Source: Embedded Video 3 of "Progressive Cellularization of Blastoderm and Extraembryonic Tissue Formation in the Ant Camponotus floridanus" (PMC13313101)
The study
The authors film early embryos of the carpenter ant Camponotus floridanus, to see how the syncytial egg becomes a cellular blastoderm and how the extraembryonic tissues arise. The eggs carry endosymbiotic bacteria.

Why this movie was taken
It is part of the basic description of blastoderm formation. A pre-cellularization egg was injected with LifeAct-mCherry protein, which labels F-actin (white), including cortical actin and cell outlines. No genetic treatment is described. There is one panel, labelled lateral view; by the paper's figure convention anterior is left and dorsal up. Known regions at this stage include the germ disc (anterior-ventral) and the bacteriocyte region (posterior). Confocal, 20x objective, 30-40 z-sections at 2 µm steps, one time point every 10 min at about 20°C. The printed clock runs from 01:40 to 05:00, read as h:min from the frame count; its zero is not stated. No scale bar is visible.

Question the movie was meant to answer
Where and when do cell outlines appear across the egg, and how do the regions compare?

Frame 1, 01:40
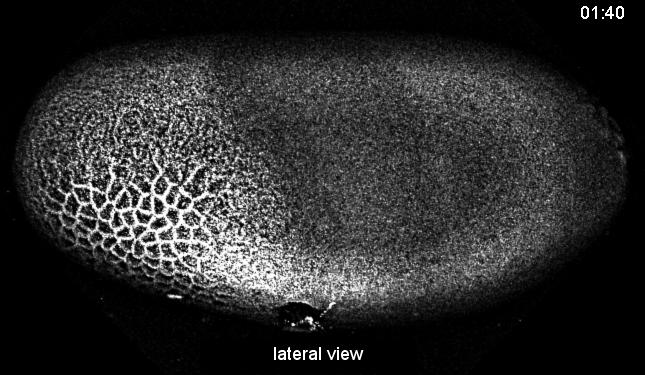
An early ant egg is a syncytium: nuclei divide in a shared cytoplasm around the yolk, then settle beneath the single surface membrane. In *Drosophila*, actin and myosin line the furrows as membrane grows inward between neighbouring nuclei and eventually closes off each cell; something similar probably operates here. The *Camponotus* egg is regionalised, with a germ disc anterior-ventrally and a posterior bacteriocyte region where endosymbionts gather. LifeAct-mCherry reports F-actin, so the film asks when each region builds cell outlines, and whether they all follow the same schedule.

At this point the egg is already strongly asymmetric. The anterior-ventral cortex, where the germ disc lies, has organised its actin into closed polygons, presumably one per nucleus, though nuclei are unlabelled. An earlier recording of this egg shows domes here from about 00:50 and a lattice by 01:30, so this is a moment within a sequence rather than its start. At the patch's dorsal and posterior edges the outlines are fragmentary, giving way to coarse actin speckle and then, over the central and posterior flank, a weak haze. The posterior pole is not blank, however: three or four rounded actin-coated bumps stand on its dorsal rim. They could be local caps, or pole cells, which the wasp *Nasonia* forms early at this pole (PMC6785909). Surface outlines alone cannot show whether any compartment is closed basally.

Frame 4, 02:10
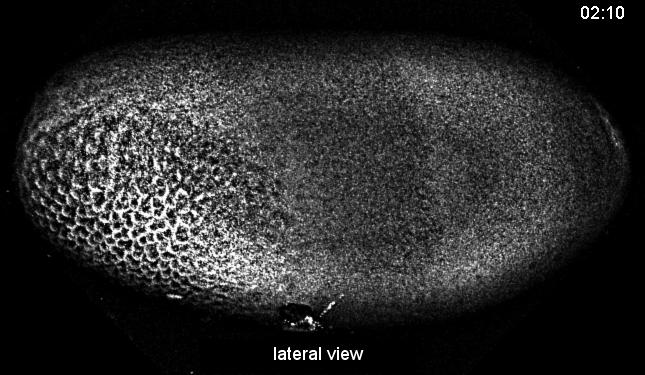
The germ disc is dissolving its first lattice and rebuilding a finer one, while compartment formation extends dorsally and toward the anterior pole. The sharp, straight-sided polygons first thin, then by 02:10 give way to smaller, rounder compartments with thick, scalloped rims; their spacing shrinks by about a fifth, so density rises roughly one and a half times. Dorsal to them, dark rounded domains now sit within a coarse, still incomplete meshwork.

The earlier polygons were therefore probably transient furrows rather than finished cells. In *Drosophila*, such furrows regress and re-form around more nuclei at each syncytial division (PMC4359736), and a division here would explain the finer spacing. Nuclei packing more tightly is an alternative. Unlabelled nuclei and 10-minute sampling leave this open.

The posterior pole loses its organisation at the same time: its rounded bumps, still present at 01:50, flatten into a smooth actin line by 02:00–02:10. Finished pole cells should not vanish, so these were more likely caps sharing a roughly common cycle with the germ disc, unless they moved out of view. The patch's posterior limit shows no clear net advance, and the central egg still lacks outlines.

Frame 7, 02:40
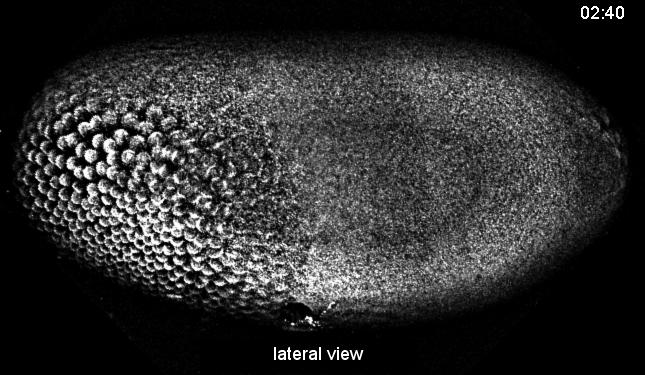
The anterior cortex is bulging outward: each compartment swells into a dome coated with F-actin, where actin had mainly marked the rims. Distinct domes appear first near the anterior-dorsal edge of the patch by 02:20, become sharper by 02:30, and fill much of the anterior cortex by 02:40. They are larger and better separated dorsally, small and tightly packed ventrally, probably because nuclei are denser in the germ disc.

In *Drosophila*, actin caps lift the membrane above each nucleus before furrows form between them, so this could be a new round of caps. Equally, deepening furrows could make the surface bulge. The dark gaps fit clefts between domes, though surface rendering may exaggerate the relief.

Behind the domes, loose speckle is resolving into arcs, within a posterior boundary that barely moves; this looks more like filling in than expansion. The central egg remains unpartitioned. At the posterior pole the rim is still smooth at 02:20, but rounded bumps return from 02:30 and are clear by 02:40, along the same stretch where earlier ones flattened. The pole thus seems to start its own new round of caps, some 10–20 minutes after the germ disc.

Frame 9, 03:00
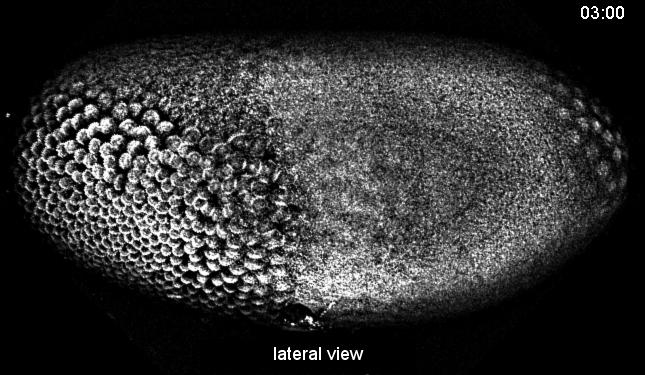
The posterior pole is enlarging its own field of caps. The bumps that returned by 02:40 become more distinct by 02:50, and by 03:00 they form a cluster of rounded, actin-rich domes, fainter and more widely spaced than those in the germ disc. This field now reaches from the rim onto the visible flank, well beyond the few bumps seen at 01:40. The unpartitioned central egg still separates the two patches, so compartments do not simply spread outward from the germ disc. Nuclei probably organise actin locally wherever they sit beneath the membrane. The cluster lies toward the bacteriocyte region, but LifeAct cannot identify bacteriocytes or show whether nuclei have just arrived there.

The anterior patch mainly fills in. Behind the first domes, arcs close into rounded compartments almost to the posterior boundary, which still barely advances, while anterior-dorsal speckle persists. Ventrally, domes press into a tighter lattice with more continuous rims, consistent with furrows forming between caps. The maturation is graded: germ disc ahead, its margin behind, posterior pole later still.

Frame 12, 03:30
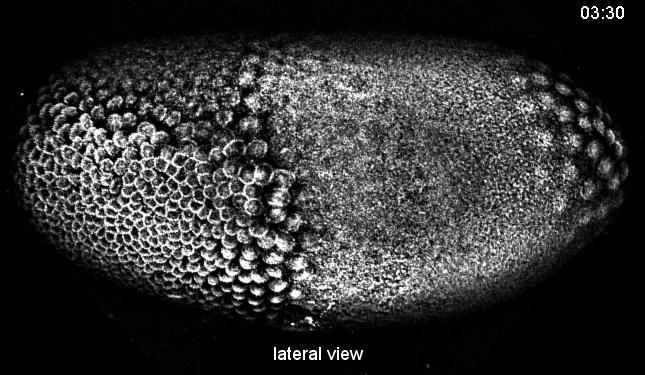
The germ disc is turning domes into a continuous lattice as F-actin shifts from the dome surfaces to shared borders. By 03:10 its ventral domes are packed into polygons, and by 03:30 straight-sided compartments reach dorsally and toward the posterior margin, where separate domes persist. Domes probably broaden until they meet, with furrow actin then assembling along the contacts, as *Drosophila* caps give way to furrows. The lattice has not simply returned to its 01:40 state: the same area of germ disc now holds about twice as many compartments. A doubling fits one round of nuclear division between the two lattices, each compartment re-forming around a daughter nucleus, although nuclei are unlabelled and inflow could contribute. Whether this lattice is another transient stage or the final cellularization is open; a lattice that dissolves again would favour the cycle.

Dorsally, the remaining speckle resolves into faint domes from 03:20, including a file along the patch's posterior boundary, which itself advances only slightly. At the posterior pole, domes become brighter and better separated, and fainter ones appear farther from the tip. They stay rounded and isolated, perhaps because nuclei are sparser there or their schedule lags. The central cortex grows coarser but still lacks outlines.

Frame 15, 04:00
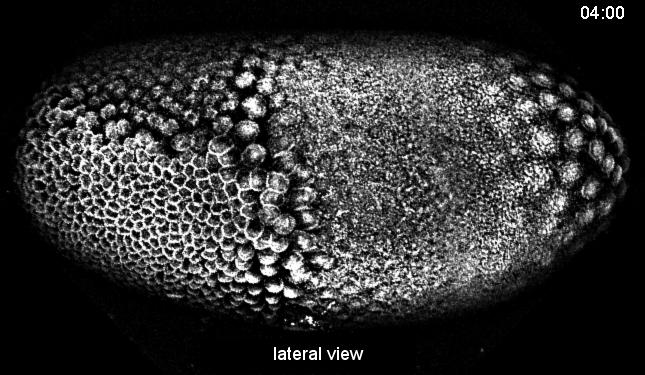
The germ disc is holding its lattice while its margin recruits new cortex. Ventral and mid-lateral compartments stay polygonal through 04:00, with more continuous shared borders that now take in some of the former marginal domes. This persistence favours stabilising furrows, perhaps final cellularization. But later syncytial cycles lengthen in *Drosophila*, so a slow interphase remains possible, and basal closure cannot be seen.

The patch's posterior limit, nearly static until now, advances by about one dome row: blurred actin concentrations beyond it at 03:40 become distinct domes by 04:00. They arise within formerly speckled cortex, so nuclei have probably arrived beneath it, rather than finished compartments sliding backward. The marginal domes are large, consistent with sparser nuclei.

Near the posterior pole, speckle likewise condenses into broad, soft-edged actin patches on the central side of the existing domes. Both fronts thus encroach on the central cortex, which coarsens further but remains without outlines.

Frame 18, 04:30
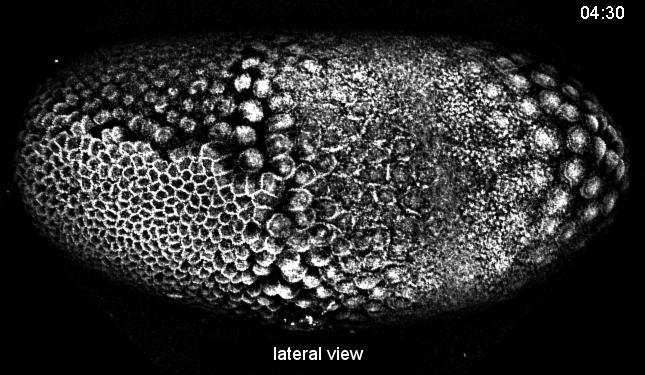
The central cortex, the last large unpartitioned region, is beginning to build outlines. Short F-actin segments appear within its speckle at 04:10, lengthen by 04:20, and by 04:30 enclose large, partly open compartments reaching about mid-egg. They arise at scattered sites, several compartment widths beyond the germ disc margin, so my 04:00 picture of two encroaching fronts was too simple. Nuclei probably already lay beneath this cortex, with furrow actin assembling locally between them. Laterally these compartments look flatter than the germ disc's earlier domes, and borders appear without a conspicuous dome stage, though ventrally some bulge. Sparse nuclei, or caps too weak or brief to resolve, could explain this.

Posteriorly, the soft actin patches sharpen into large domes, while the cortex between them and the new outlines remains coarsely speckled.

The germ disc keeps its lattice and incorporates more marginal domes, further supporting stabilisation over another cycle. Its dorsal neighbours remain small, separate domes, so proximity to the disc alone does not set the schedule.

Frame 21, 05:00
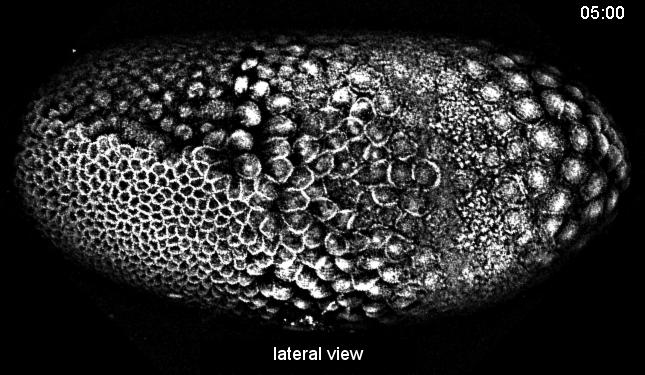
The central egg is enclosing its compartments, so cortical partitioning now reaches slightly past mid-egg. The short F-actin segments of 04:30 lengthen into arcs by 04:40 and wrap around large, rounded compartments by 04:50 to 05:00, although many rims are still open. Their domed, actin-speckled surfaces now stand out, so my 04:30 contrast between flat central compartments and germ-disc domes was overstated. Here doming and border assembly seem to overlap, whereas domes came clearly first in the germ disc's last round.

Posterior domes broaden and crowd together, with a few partial rims on their central side. Between the two populations, a narrowing belt of coarse speckle still lacks a continuous lattice.

The germ disc has now kept its polygons for about 90 minutes with no further rise in their density, whereas the lattice of 01:40 was breaking up within 20–30 minutes. That favours final cellularization, although basal closure is not shown. Dorsal to the disc most small domes stay separate, but from about 04:40 a few next to the lattice edge, and a pair farther back, flatten and run together into broad speckled patches. They may be fusing or spreading, or sinking from the surface. Regional schedules therefore differ to the end, perhaps reflecting nuclear density, regional cytoplasm or future fate; LifeAct alone cannot distinguish these.

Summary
The ant egg begins as a syncytium and partitions its cortex region by region, probably by organising F-actin around nuclei beneath the membrane. As in *Drosophila*, actin-rich domes (caps) seem to precede border actin (furrows), although nuclei and membrane are unlabelled here. At 01:40 the anterior-ventral germ disc alone has a polygonal lattice, while a few rounded bumps stand on the posterior rim. Both are lost around 02:00–02:10. The germ disc re-forms smaller compartments, which swell into domes by 02:40 and recover straight shared borders by 03:30, at about twice the earlier density. That lattice and its density then hold to 05:00, which favours final cellularization. The posterior pole's bumps return from 02:30 and become a larger field of domes by 03:00, multiplying toward the centre. The germ disc's margin adds large domes by 04:00. The central cortex, at first only speckled, forms actin segments from 04:10 and partly enclosed compartments by 05:00. Dorsal to the disc, most domes stay small and separate, though a few flatten and run together from about 04:40. Local nuclear arrival or density probably sets these schedules, but regional cytoplasm could too.

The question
Partly answered. Outlines come first in the germ disc; an earlier recording of the same egg shows domes from about 00:50 and a lattice by 01:30. The lasting lattice dates from about 03:30. The posterior pole has transient bumps until 01:50, a field of separate domes by 03:00 and only partial rims by 05:00. The central egg stays unpartitioned until 04:10, then forms open outlines that reach slightly past mid-egg by 05:00, with a speckled belt still unresolved. Anterior-dorsal cortex away from the first dome field has domes from about 03:20 but no lattice. Compartments are small and tightly packed in the germ disc, larger centrally and posteriorly. The frames at 01:40, 03:30 and 05:00 show this best. This movie does not show basal closure, the hidden side or the end state. A longer recording of the same egg shows the germ-disc lattice still present beyond 11:00, the central outlines closed into a lattice by about 07:00, and the speckled belt replaced by a few giant compartments by about 08:00.

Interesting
1. The germ disc loses its first lattice (01:40–02:10) and rebuilds one after a dome stage (02:40–03:30) with about twice as many compartments in the same area. This fits one syncytial division, and the posterior rim flattens and re-domes almost in step, as if the two poles share a cycle. The remodelling and doubling are clear; the division is inferred. Film LifeAct with a nuclear label at 1–2 minute intervals.

2. The lattice ends dorsally at an increasingly sharp edge, beyond which most small domes remain separate and a few flatten and merge. This could be an early boundary between embryonic and extraembryonic fates. The edge is clear and persists in the longer recording; its meaning is a guess. Track cells from both sides and stain for extraembryonic markers such as zerknüllt.

3. Central compartments gain arcs of border actin while still domed and apart, whereas germ-disc domes came first and packed before sharing borders. Sparse nuclei may need each to build its own rim, or this region may cellularize differently. Confidence is low to moderate. Image membrane, myosin and nuclei in cross-section, and compare regions after locally altering nuclear density.

